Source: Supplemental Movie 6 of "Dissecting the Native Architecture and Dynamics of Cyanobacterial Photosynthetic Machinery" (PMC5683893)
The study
The authors fuse eGFP to one photosynthetic complex at a time (photosystem I, photosystem II, cytochrome b6f or ATP synthase) in the rod-shaped cyanobacterium Synechococcus elongatus PCC 7942, and use live imaging to ask where each complex sits in the thylakoid membranes and how it moves, with and without intense red light.

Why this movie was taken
It is the no-red-light comparison for the photosystem II strain, in which eGFP is fused to the CP47 (PsbB) subunit. Live cells are filmed by time-lapse confocal microscopy with an optical section of about 2 µm. Single merged panel: green is taken to be eGFP (photosystem II) and red chlorophyll fluorescence from the thylakoid membranes; yellow or orange is overlap. The colour key is not printed. Recorded for 10 min and played at 15 frames per second; the exact frame interval and scale are not given.

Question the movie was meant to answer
How is the photosystem II signal distributed in cells not exposed to intense red light, and does that distribution change over minutes?

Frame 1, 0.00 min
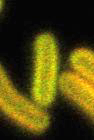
Photosystem II sits in the thylakoids of these rod-shaped cyanobacteria, which in this species run as nested layers beneath the cell envelope around a central cytoplasm holding DNA and carboxysomes. There it uses light energy, much of it gathered by phycobilisomes, to split water and pass electrons via plastoquinone to cytochrome b6f and on towards photosystem I. CP47 is a chlorophyll-binding core subunit, so its eGFP tag reports where photosystem II is, while chlorophyll fluorescence marks the thylakoids more generally. Earlier bleaching studies found photosystem II nearly immobile in this species until intense red light mobilised it; this movie asks how steady its distribution is without that trigger.

At the start, photosystem II is spread through the thylakoid system: in the upright cell, eGFP and chlorophyll overlap along both flanks and around the ends, with a slightly weaker core. The core is not empty, probably because a 2 µm section takes in membranes above and below it. Photosystem II is mildly uneven, with an eGFP-rich patch near one pole and chlorophyll-richer stretches elsewhere. Neighbouring cells show relatively more chlorophyll, perhaps reflecting differences in tagged-protein content or focus. Whether the patches are lasting domains or noise, one frame cannot say.

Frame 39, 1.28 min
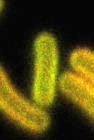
Photosystem II holds its large-scale arrangement over this first minute or so. In the upright cell, eGFP still follows the thylakoids along both flanks and around the ends, with a weaker core. The flanks become slightly more distinct in both reporters together, which fits a small focus drift better than complexes gathering there.

The small patches behave differently. The eGFP-rich spot near one pole weakens and returns, while others appear for about four seconds along the flanks and leave no trail. This answers the earlier doubt in part: most of this fine mottling is probably detection noise, not complexes travelling between domains.

The neighbours stay relatively richer in chlorophyll fluorescence, but not all equally. In the upper right-hand cell the eGFP-to-chlorophyll ratio falls by roughly 7%, because its chlorophyll fluorescence gains relative to the other cells while its eGFP hardly changes. A shift in chlorophyll fluorescence yield would do this without any photosystem II moving.

The steady eGFP pattern fits a membrane so crowded, and so full of binding partners, that large complexes diffuse little. It cannot prove immobility, because identical tagged complexes could exchange places unseen; the earlier bleaching studies are what address that.

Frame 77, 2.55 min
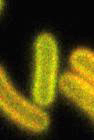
Photosystem II shows no net redistribution over this interval. In the upright cell, eGFP still lines both flanks and rounds the poles with a weaker core, and the curved neighbour keeps the same two-flank pattern with its higher share of chlorophyll. Fine eGFP-rich and chlorophyll-rich specks again come and go without spreading, merging or moving along the membrane, which supports reading them as noise.

A broader unevenness does seem to last: the half of the upright cell nearest the curved neighbour stays slightly brighter along its flanks. That could be a real regional difference in thylakoid or photosystem II content, but a slight tilt of the cell would look the same.

The membranes are probably not inactive. Electron transport and phycobilisome movement could continue beneath this steady pattern, since neither needs photosystem II to relocate and neither is reported here.

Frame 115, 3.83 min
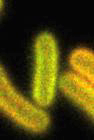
Photosystem II still shows no directed redistribution, now almost four minutes in. In the upright cell, eGFP keeps to both flanks and poles around a weaker core, about as clearly as at any time so far. The half nearest the curved neighbour remains about 7 to 8% brighter in both reporters. A difference that outlasts the flickering specks and is shared by eGFP and chlorophyll suggests a stable regional difference in membrane content or a fixed tilt.

The pole of the neighbour facing the upright cell's flank looks relatively richer in eGFP in the last few frames, but the change is small and within its usual flicker. No matching loss elsewhere shows where photosystem II could have come from, and new synthesis would probably be too slow to remodel a pole in seconds.

The slower change is in the upper right-hand cell, whose chlorophyll fluorescence has continued to gain on the other cells while its eGFP stays level. Its photosystem II content therefore looks unchanged, and a rise in its fluorescence yield, or a fall in the others', is likelier.

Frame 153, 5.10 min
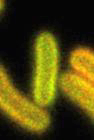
Photosystem II has kept its arrangement past five minutes, and the one hint of local movement has not held up. The neighbour's pole facing the upright cell, which looked relatively eGFP-rich, has gone back and forth and is again mixed with chlorophyll-rich signal, so focus or noise explains it better than photosystem II moving in. In the upright cell, eGFP still lines both flanks and poles, and the half nearest the curved cell stays brighter in both reporters. Nothing rearranges visibly under the imaging light. Bleaching cannot be judged, because the brightness of each reporter over the whole field is held constant throughout, evidently by processing of the movie.

A steady CP47 signal need not mean unchanging photosystems. In cyanobacteria, light damages the D1 subunit, which is replaced while much of the core, including CP47, can be reused; such turnover could go on here unseen. Earlier work proposed that red-light mobilisation of photosystem II serves this repair. Without that trigger, any repair under way produces no visible redistribution at this scale.

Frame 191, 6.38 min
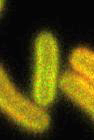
Photosystem II keeps its cell-wide arrangement through six minutes: in the upright cell, eGFP still follows both flanks and rounds the poles, though in both reporters the flanks begin to soften slightly after about 5.8 min, as a slow focus drift would produce. An eGFP-rich stretch on the flank away from the right-hand neighbours appears, lasts only briefly and disappears without moving along the membrane, and the half near the curved cell then becomes more speckled. Neither change shows a matching loss elsewhere, so noise remains likelier than migrating complexes. Beneath the specks, the half nearest the curved cell stays brighter in every frame, by 7 to 12% in eGFP.

The neighbours remain relatively richer in chlorophyll fluorescence, but this need not mean more chlorophyll. In cyanobacteria at room temperature, much of that emission comes from photosystem II, and its yield rises when reaction centres close. The cells could therefore differ in photochemical state as well as in tagged-protein content. The upper right-hand cell, whose eGFP-to-chlorophyll ratio has fallen by about a tenth since the start without a change in its eGFP, points to fluorescence yield as at least part of the difference there.

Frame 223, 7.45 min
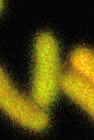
Photosystem II keeps its two-flank arrangement through most of this interval, with the flanks slowly softening in both reporters. Then, in a single recorded step of about four seconds at the end, the weaker core of the upright cell fills in and its flanks stop standing out. This is probably not photosystem II moving inward. The complexes are confined to thylakoid membranes, so sliding along them would not empty the flanks into the central cytoplasm, and all the membranes would hardly rearrange this fast.

The neighbouring cells blur at the same moment and in both reporters, pointing to a focus shift, the abrupt end of the slow drift. A section nearer the top or bottom of these rods would catch thylakoids face-on, giving a brighter middle and softer edges, which fits layers that wrap around the cell.

Before that, an eGFP-rich patch toward the pole away from the curved cell lasted only briefly, as earlier specks did. The neighbours' higher chlorophyll share survives the blur, so focus alone is a less likely cause of that difference.

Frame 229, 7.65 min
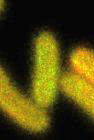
Photosystem II is probably staying where it was in the thylakoids while the optical section moves back toward mid-cell. Over about twelve seconds the filled-in middle of the upright cell weakens a little, and eGFP begins to stand out again along parts of both flanks, though less clearly than in the first minutes. The two right-hand neighbours also become better separated. A partial recovery this quick, shared between cells, supports the earlier focus explanation. Complexes held in the membranes would be unlikely to leave the flanks and return in step.

The eGFP-rich specks along the flank facing those neighbours change place from one frame to the next without a traceable path, so they give no evidence of photosystem II travelling along the membrane. The neighbours' higher chlorophyll share looks much the same, so the balance between the two reporters in each cell has not shifted, although any real dimming out of focus is hidden by the constant brightness of the field.

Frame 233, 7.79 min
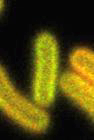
Photosystem II is back in its original pattern, which indicates that it never left the thylakoids. In the upright cell, eGFP again lines both flanks and rounds the pole away from the curved cell, around a weaker core, as clearly as in the first minutes. Most of this return comes in the last four seconds or so, and the neighbours regain their edges and weaker cores in step, in both reporters. Separate cells would be unlikely to rearrange their membranes together this fast, so the optical section has most likely returned to mid-cell, where the layered thylakoids are cut edge-on along the flanks.

The recovered pattern is a useful test: the blur hid the arrangement without any lasting redistribution. The flank facing the right-hand neighbours is again eGFP-rich toward the curved cell, which modestly revives the idea of a lasting regional difference, though tilt could still explain it. The neighbours' higher chlorophyll share is also unchanged, so it does not depend on focus.

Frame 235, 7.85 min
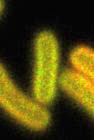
Photosystem II stays in its thylakoid arrangement over these roughly four seconds. In the upright cell, eGFP still follows both flanks and rounds the poles, as distinct from the core as a moment before. What does happen is that all the cells jump together by about 3% of the upright cell's length, away from the curved cell. Separate cells displaced by the same amount in one step point to the sample or stage being nudged, not to cells moving themselves or membranes changing.

The eGFP-rich stretch on the flank facing the right-hand neighbours has faded, while a similar one now shows on the opposite flank, farther from the curved cell. Photosystem II is unlikely to have crossed the cell: it would have to travel around within the thylakoids, and earlier bleaching work found it nearly immobile without red light. The eGFP-rich flank that hinted at a lasting regional difference in the last note therefore looks weak, and noise in the eGFP-to-chlorophyll ratio is likelier. The neighbours keep their higher chlorophyll share.

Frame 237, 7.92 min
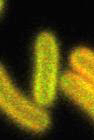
Photosystem II shows no real change in distribution over these roughly four seconds. In the upright cell, eGFP still follows both flanks and rounds the poles around a slightly weaker core. The cells that jumped together a moment ago now return together almost to where they were. A shared excursion that reverses within seconds fits a brief disturbance of the sample, and the thylakoid pattern came through it unchanged.

The eGFP-rich stretch on the flank farther from the right-hand neighbours has largely broken up, which supports the noise reading in the last note. Small specks now show nearer the upright cell's middle and at the neighbour's pole facing it. That pole has brightened and dimmed before, and photosystem II cannot pass between separate cells, so these specks are no evidence of transport. Their rapid turnover contrasts with the steady two-flank pattern, as expected if the complexes stay within stable thylakoids.

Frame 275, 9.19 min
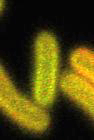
Photosystem II stays in its layered thylakoid arrangement past nine minutes, with no directed movement. In the upright cell, both flanks are clearest around 8.4 min, then stand out less from the core. By 9.2 min the flank facing the right-hand neighbours is still distinct, while the pole away from the curved cell is softer. The curved cell also loses contrast between flanks and core, so a mild focus or tilt change is likely.

At that far pole of the upright cell, the eGFP share relative to chlorophyll has settled about 7% below its level in the first four minutes, and the half around it shows a smaller fall. Tilt alone should dim both reporters alike, so a focus difference between the two wavelengths, slightly uneven loss of eGFP, or a small real change in photosystem II all remain possible. No patch travels away from the pole.

The eGFP-rich specks at the neighbour's pole have gone, with no trail along its membrane, again fitting noise.

The upper right-hand cell remains the richest in chlorophyll fluorescence. The curved and lower right-hand cells have gained only about 4% in relative eGFP since the start and remain well below the upright cell. These contrasts probably reflect different amounts of tagged CP47 or chlorophyll fluorescence yield; this movie cannot separate them.

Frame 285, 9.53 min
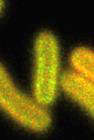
Photosystem II is still in its layered thylakoid arrangement near the end of the recording. In the upright cell, the flanks blend into the core around 9.3 min, then both stand out again by 9.5 min, and eGFP also follows the sides of the pole away from the curved cell. That pole's outline is distinct again, so its softening was probably focus or tilt. Its tip, however, stays relatively richer in chlorophyll fluorescence whether sharp or soft, so the lower eGFP share there does not come and go with these small changes of focus.

The lower right-hand cell's pole becomes relatively eGFP-rich for a few seconds around 9.4 min and then returns to a mixed signal, with no trail along the membrane, so noise or focus remains likelier than recruitment. The curved cell's outer flank is chlorophyll-richer than its core, as it has been since the start.

At this resolution, the thylakoids keep a stable photosystem II pattern without intense red light. That agrees with the low mobility found by bleaching, but does not measure it.

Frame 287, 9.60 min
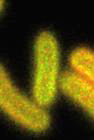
Photosystem II shows no real relocation over these roughly four seconds. In the upright cell, the flanks stand out less from the core in both reporters. The curved cell's outer flank does not soften with it, so this is less clearly a shared focus change than the blur near 7.5 min; a slight tilt of the upright cell, or noise after an unusually crisp frame, would explain it. Complexes leaving the flanks would not dim chlorophyll fluorescence there in step unless the membranes moved too.

A narrow stretch of the upright cell's middle that was relatively chlorophyll-rich is now partly eGFP-rich. In this section, that middle probably includes thylakoids above and below the central cytoplasm, and such a quick reversal fits noise in the two signals rather than photosystem II arriving there. The lower right-hand cell's pole is again relatively eGFP-rich, as it was around 9.4 min; this on-and-off behaviour, with no trail along the membrane, argues against recruitment. The upper right-hand cell remains the richest in chlorophyll fluorescence, so the contrast between cells outlasts the changing patches within them.

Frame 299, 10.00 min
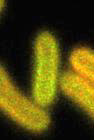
Photosystem II ends the ten minutes in essentially the thylakoid arrangement it began with. In the upright cell, eGFP still picks out both flanks, modestly, around 9.7 to 9.8 min, and they remain only slightly above the core at 10 min, softer than in mid-recording and in both reporters, as focus drift would produce. An eGFP-rich patch near the pole away from the curved cell shows at 9.93 min and is gone four seconds later, again without a trail.

The half nearest the curved cell finishes relatively eGFP-rich, while the opposite pole's tip is richer in chlorophyll fluorescence. The last frame exaggerates this, but a gradient of about 3% between the halves has persisted in recent minutes, and it was absent in the first four. Chlorophyll keeps the same balance between halves, so tilt alone does not explain it. Focus differing between the two wavelengths, uneven eGFP loss or a slight real shift of photosystem II remain open. The upper right-hand cell is still the richest in chlorophyll fluorescence.

Without intense red light, then, photosystem II shows no large redistribution over minutes. Crowded membranes probably restrain it, but exchange between identical complexes would remain hidden here.

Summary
Photosystem II uses light energy to split water and send electrons into the transport chain. In *Synechococcus elongatus* it sits in thylakoids layered beneath the cell envelope. At 0 min, CP47-eGFP overlaps chlorophyll fluorescence along both flanks and around the poles of the upright cell, with a weaker core. That arrangement is still present at 5.10 min and, with softer contrast, at 10 min. Small eGFP-rich patches mostly last about four seconds and leave no traceable path, so most are probably noise.

The main interruption comes at 7.45 min, when, after a slow softening, cores fill in and edges blur within about four seconds in several cells and both reporters. The original pattern returns by 7.79 min, so a focus shift is much likelier than membranes rearranging. At 7.85 min all the cells jump together by about 3% of a cell length and are nearly back by 7.92 min, a brief disturbance of the sample. Bleaching cannot be judged, because the movie holds each reporter's whole-field brightness constant; only differences between cells and regions can be read. Crowding and protein-protein contacts probably restrain photosystem II, while electron transport and repair could continue unseen.

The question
Without intense red light, photosystem II is spread through the thylakoid system, strongest along the flanks and mildly uneven within cells. It shows no large net redistribution over ten minutes. The movie answers the distribution part clearly at this resolution: the frames at 0 and 5.10 min show the two-flank pattern best, and 10 min shows it broadly retained. It answers the dynamics part only partly. The 7.65 min frame is unreliable for distribution because of focus, and a slow eGFP gradient of about 3% along the upright cell cannot be assigned to real movement. A constant pattern also cannot exclude exchange between identical complexes, and this movie alone cannot show what red light changes.

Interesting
1. The upper right-hand cell's eGFP-to-chlorophyll ratio falls by about a tenth over the first four minutes, then holds, because its chlorophyll fluorescence gains relative to the other cells while its eGFP stays level. I am confident of the change but not its cause; a shift in fluorescence yield, as when reaction centres close or light-harvesting is rebalanced, is likelier than a change in photosystem II content. The steadier difference between all three neighbours and the upright cell could also reflect tagged CP47, since these cells carry several chromosome copies (1 to 10, PMC3480399) and replacement might be incomplete. Genotyping clonal lines, with single-cell eGFP and chlorophyll-yield measurements, would separate these.

2. In the upright cell, the half nearest the curved cell is brighter throughout, by about 6 to 9% in both reporters early on, which uneven membrane content or tilt could explain. From about 4.5 min its eGFP also rises slightly relative to the far half, reaching about 3% over chlorophyll, and the far pole's tip loses about 7% of its eGFP share. Chlorophyll does not follow, so tilt alone is not enough, but wavelength-dependent focus could be. Elsewhere in this species, regions differing in photosystem ratio kept their places for about 30 min (PMC8154081). Three-dimensional imaging and tracking poles through division would test it.

3. The left-hand cell is visibly curved yet keeps thylakoid signal along its length. Its membranes may follow a bent envelope; I am fairly sure of the shape, but not whether growth or mounting caused it. Growth imaging and electron tomography would help.

